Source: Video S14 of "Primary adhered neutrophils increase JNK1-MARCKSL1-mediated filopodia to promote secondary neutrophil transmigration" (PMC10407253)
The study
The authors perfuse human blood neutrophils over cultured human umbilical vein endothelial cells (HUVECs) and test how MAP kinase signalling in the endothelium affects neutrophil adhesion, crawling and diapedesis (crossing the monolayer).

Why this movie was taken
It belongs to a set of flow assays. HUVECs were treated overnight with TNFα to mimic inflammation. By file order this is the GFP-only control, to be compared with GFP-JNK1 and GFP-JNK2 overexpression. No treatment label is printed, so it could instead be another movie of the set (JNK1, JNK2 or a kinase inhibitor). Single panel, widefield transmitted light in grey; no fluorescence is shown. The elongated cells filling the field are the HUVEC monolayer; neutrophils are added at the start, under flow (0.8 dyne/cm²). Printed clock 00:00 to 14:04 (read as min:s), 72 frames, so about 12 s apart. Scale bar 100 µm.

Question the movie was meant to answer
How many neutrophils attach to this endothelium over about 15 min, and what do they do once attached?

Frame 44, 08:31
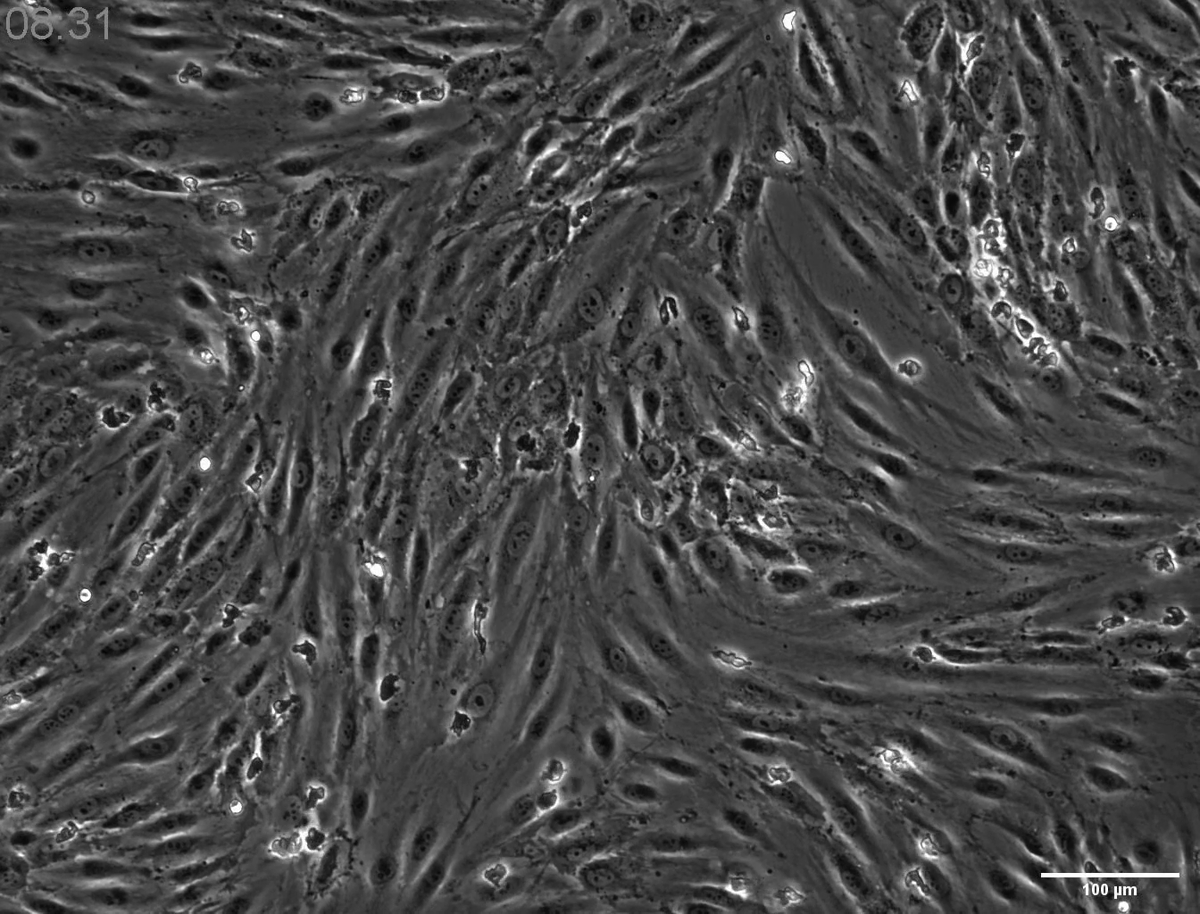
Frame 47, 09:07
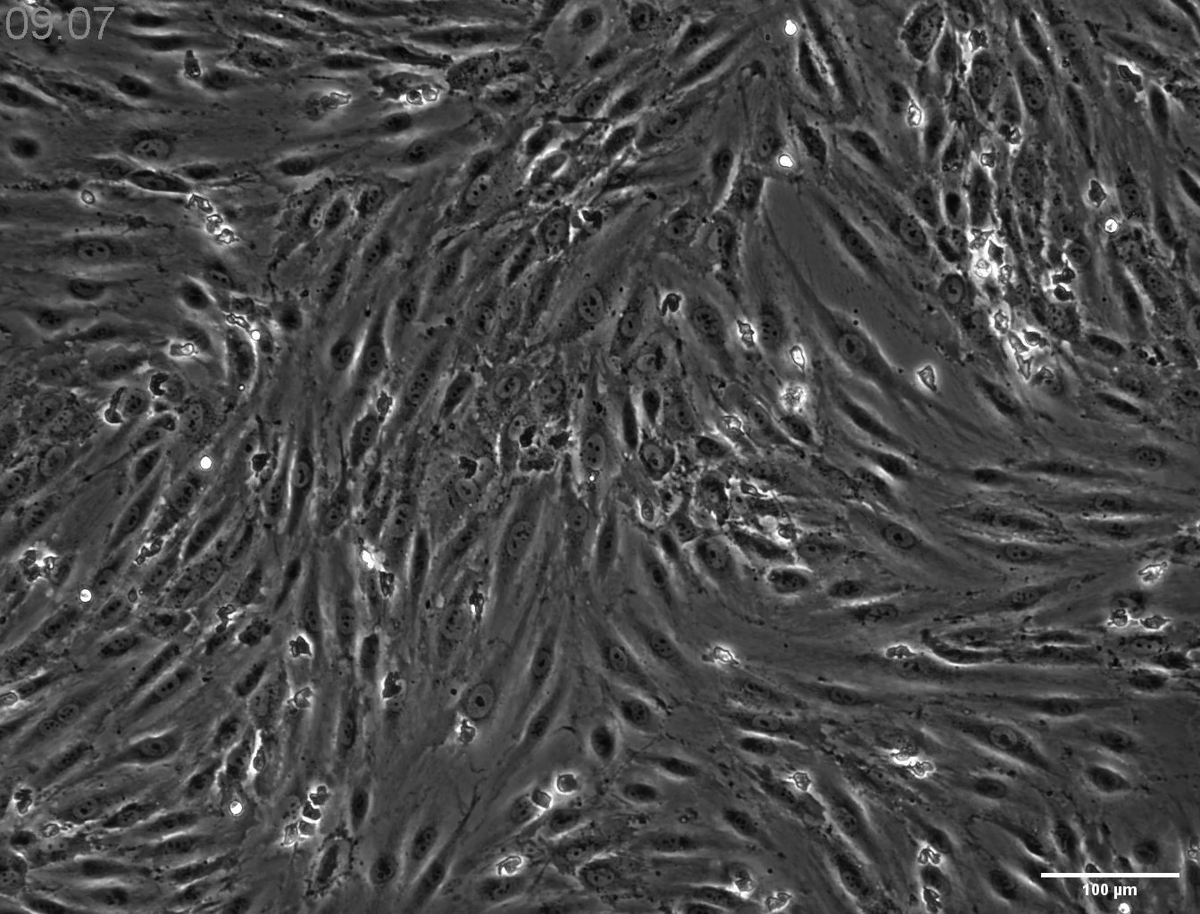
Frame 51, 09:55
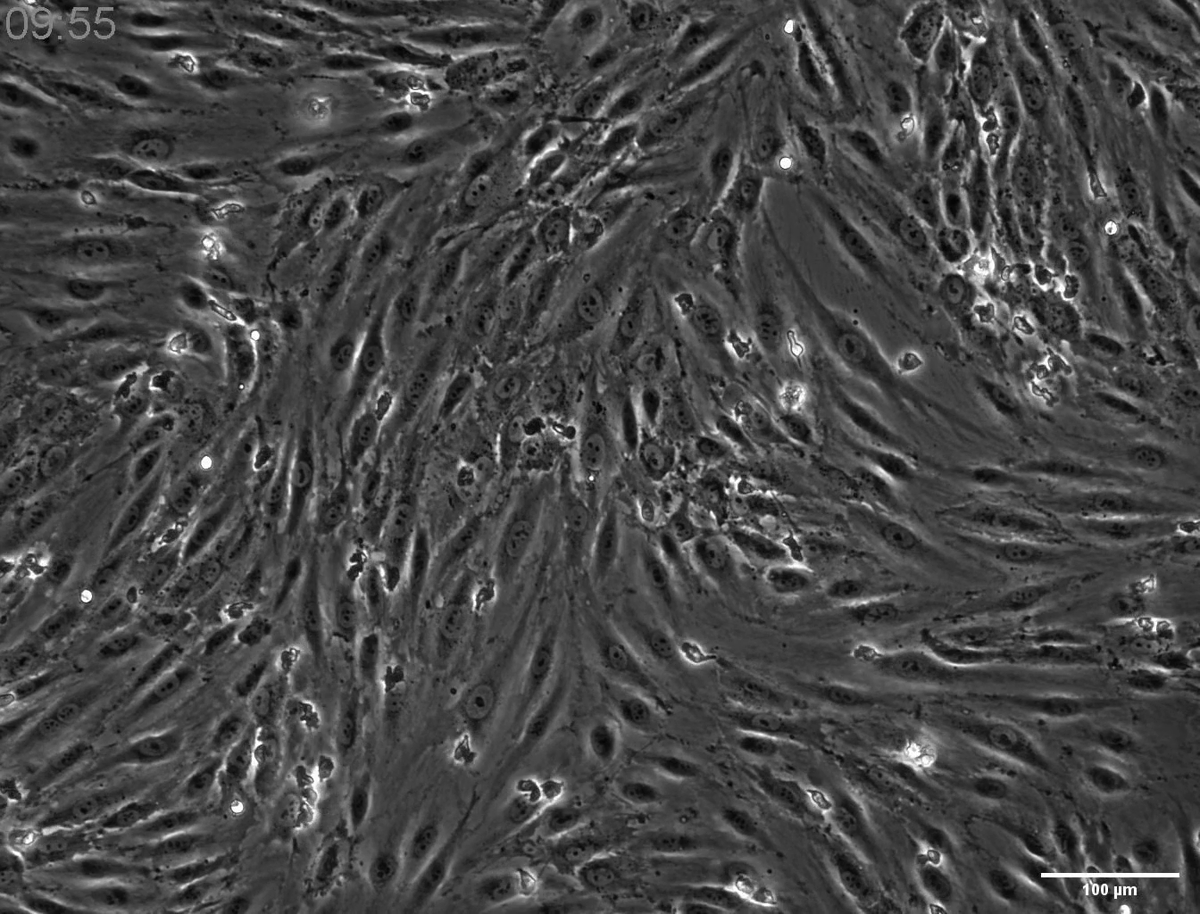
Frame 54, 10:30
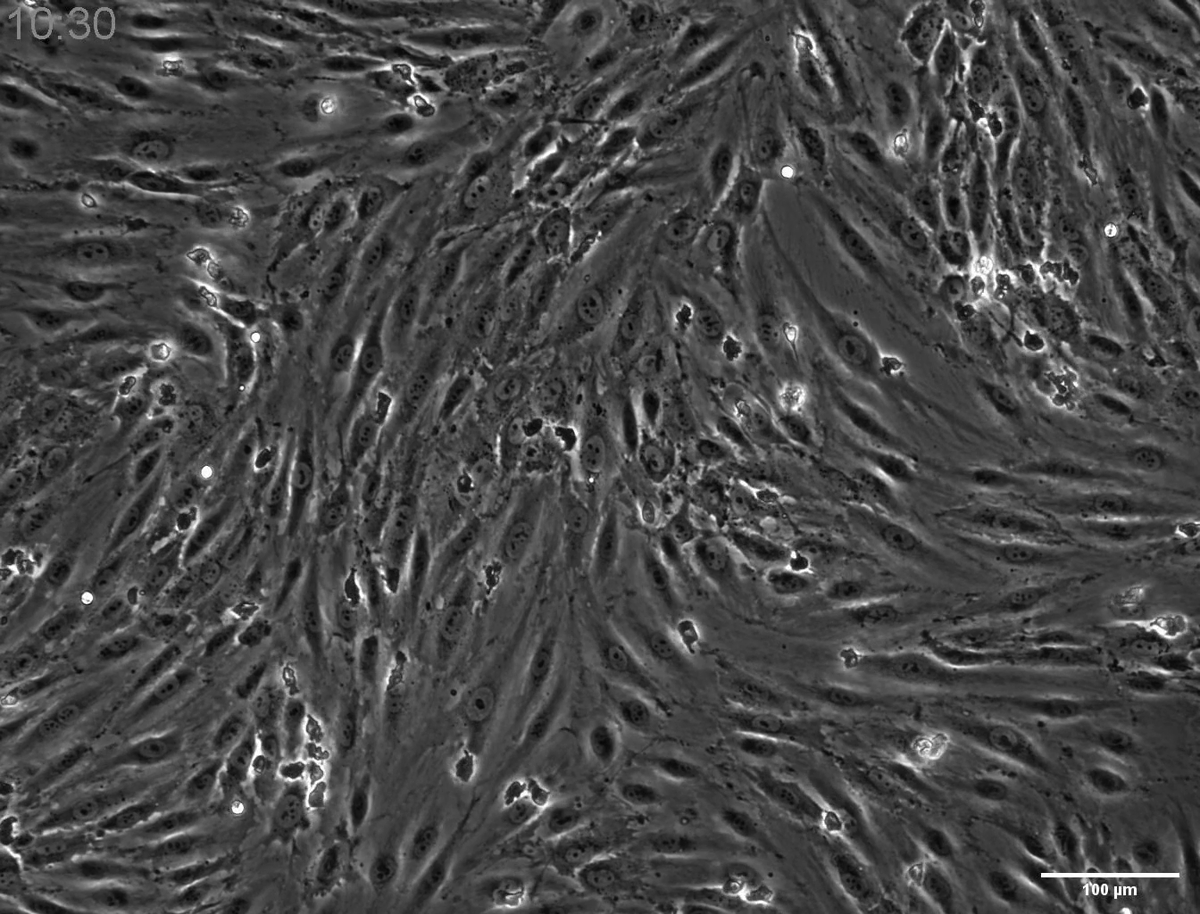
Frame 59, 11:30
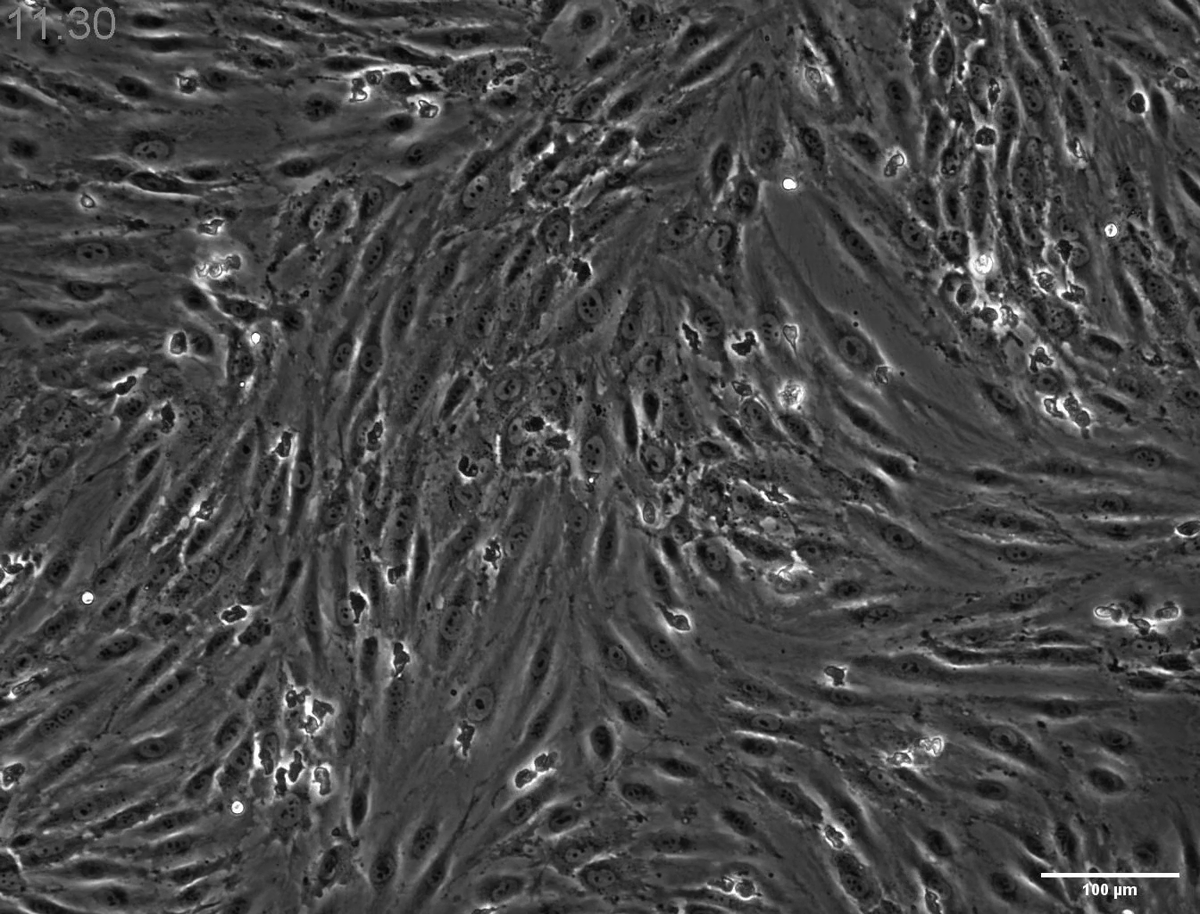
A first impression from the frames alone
Neutrophils converge from upstream and downstream into a cluster that lasts to the end. Seen: from about 08:19 several separate neutrophils move downstream in loose file toward this spot. From about 09:31 to 10:30, others that lay below it move upstream toward the same spot. By 10:30 roughly five or more dark, lobed cells are packed there, and a changing cluster remains to 14:04. The notes call clusters temporary. Individual cells here do separate, but the gathering at this site persists for over three minutes. Inference: approach from both directions cannot be explained by drag alone. A local attractant (LTB4 relay between neutrophils, or a stressed HUVEC) or an especially permissive junction used repeatedly could explain it. Established: neutrophil swarming with LTB4 relay is known in tissue; whether a small form occurs on a cultured monolayer under flow is less clear to me.

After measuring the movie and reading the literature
Seven nearby neutrophils bunch up; none join later
In one movie, seven neutrophils that had already landed within about 100 micrometres of each other on a vessel-lining cell layer drew together into a loose group, with no later arrivals seen; why they gather was not tested.

The cause was not tested, and cannot be from this movie: it has no adhesion-molecule, junction, depth or chemoattractant signal. What can be tested is whether the cells gather and whether new ones join.

They do gather. From frame 28 to frame 63 the neutrophil area within 52 µm of the site doubles (628 to 1304 px), while the surrounding ring out to 100 µm empties (893 to 54 px). By-eye tracks of seven cells show their radius of gyration falling from 55 to 25 µm, and a loose, changing group lasts to the end.

New cells do not visibly join after frame 28. I count eight cells within 100 µm at frame 28; seven form the group, one leaves, and seven are there at frame 72 with one more on the rim. Area in the 100 µm disc falls slightly (1521 to 1358 px). Earlier, from frame 14 to 28, this area did gain faster than the field, while cells were still landing and spreading.

The first reader saw other cells come up from below to a fixed spot. The four cells that move upstream are the ones that had arrived from the left, right and above. They touch near frame 43, reverse, and go 36-57 µm against the flow together, so the group shifts about 50 µm. This rules out drag alone, but upstream movement is ordinary: 45-55% of moving segments in three movies.

Evidence on attraction is mixed. Before contact, headings are not biased toward the other cells (mean cosine 0.05) and follow the HUVEC axis. After contact they point inward (0.69), and the site's gain is in the top 2-4% of discs, though the site was chosen for its cluster. Links between early landing or rough texture and later density exist in all four movies but are weakest in this one (0.20 and 0.13). Dense patches persist in three of three sister movies; the reversal is one event.

The paper is about preferred crossing areas; Figs 1, 4, 5 and 6 and the supplement as far as read show no analysis of this gathering. The nearest paper I opened, PMC9827561, reports clustered exit sites set by uneven ICAM-1; the same group reports crawling against flow and sharp turns beneath HUVECs.

My reading, about 65% likely, is rearrangement of landed cells at a permissive patch. Short-range attraction stays possible (about 15%), as does contact following; a self-amplifying swarm is unlikely (about 5%).

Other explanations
1. Short-range attraction among the cells, or to a stressed HUVEC, without new recruitment. About 15%. For: ring emptying, inward headings after f44. Against: no inward bias in the 3 min before contact, and one of 8 cells walks away. Deciding test (BLT1 block, death dye) cannot be run here.

2. Self-amplifying LTB4 swarm. About 5%. Against: number within 100 µm does not grow after f28 (8 to 7 cells; area 1521 to 1358 px). For: the faster early gain, f14-28.

3. Contact following in a file. About 15% as the main cause of the reversal; compatible with the best explanation. For: 4 of 4 touching cells move 36-57 µm upstream together; outside the cluster 0.7% of tracked 2-min segments exceed 35 µm upstream. Against: close neighbours elsewhere show no consistent alignment (mean cosine -0.39, n=10 pairs main; +0.35, n=10 mmc16; +0.27, n=5 mmc17). One event.

4. Drag alone: excluded for the reversal, which runs against the flow.

5. Drift, splice, focus: excluded for the motion (HUVECs stay in place).

6. HUVEC retraction opening space: pale patches appear at f62-72, after the gathering, so more likely a consequence; not tested.

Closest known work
Nearest: PMC9827561 (opened, passages read). Same group, HUVECs: neutrophils leave at specific sites, closer together than random by a nearest-neighbour analysis, set by uneven ICAM-1. Same: clustering at preferred patches. Differs: exit sites, not the later movement of a fixed set of cells.

PMC10503216 (opened, passages read): same group; 50% of long crawlers go against flow before exit, needing ICAM2. Same: sites reached from both flow directions. Differs: apical crawling before exit.

PMC8167051 (opened, passages read): same group, 0.8 dyne/cm2; neutrophils beneath HUVECs often turn by more than 90°, apical ones only occasionally. Same: reversals. Differs: single cells.

PMC7372224 (title and opening only): LTB4 tissue swarming with dense clusters. Differs: recruitment, not seen here.

PMC8437435 (title and opening only): junctional protrusions as hotspots.

Left as new: one event in which 7 landed cells tightened and 4 of them reversed together.

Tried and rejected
Temporal-median peak detection with pair counts: misses touching cells and flags ragged HUVEC edges; its mostly null clustering in the main movie is not used as evidence. One run returned nothing. Random-forest peak counts: clean before arrival but undercount the cluster; replaced by classifier area. mmc11 area fluctuates widely between frames (about 4-12% after arrival), so its statistics are weaker. Neighbour-heading test: 5-10 close pairs per movie, inconclusive. Site percentiles are post-selected. My first report called the interpretation 'not supported'; I changed this because drag is excluded and a permissive site, one of the reader's two options, remains the likeliest, though untested.

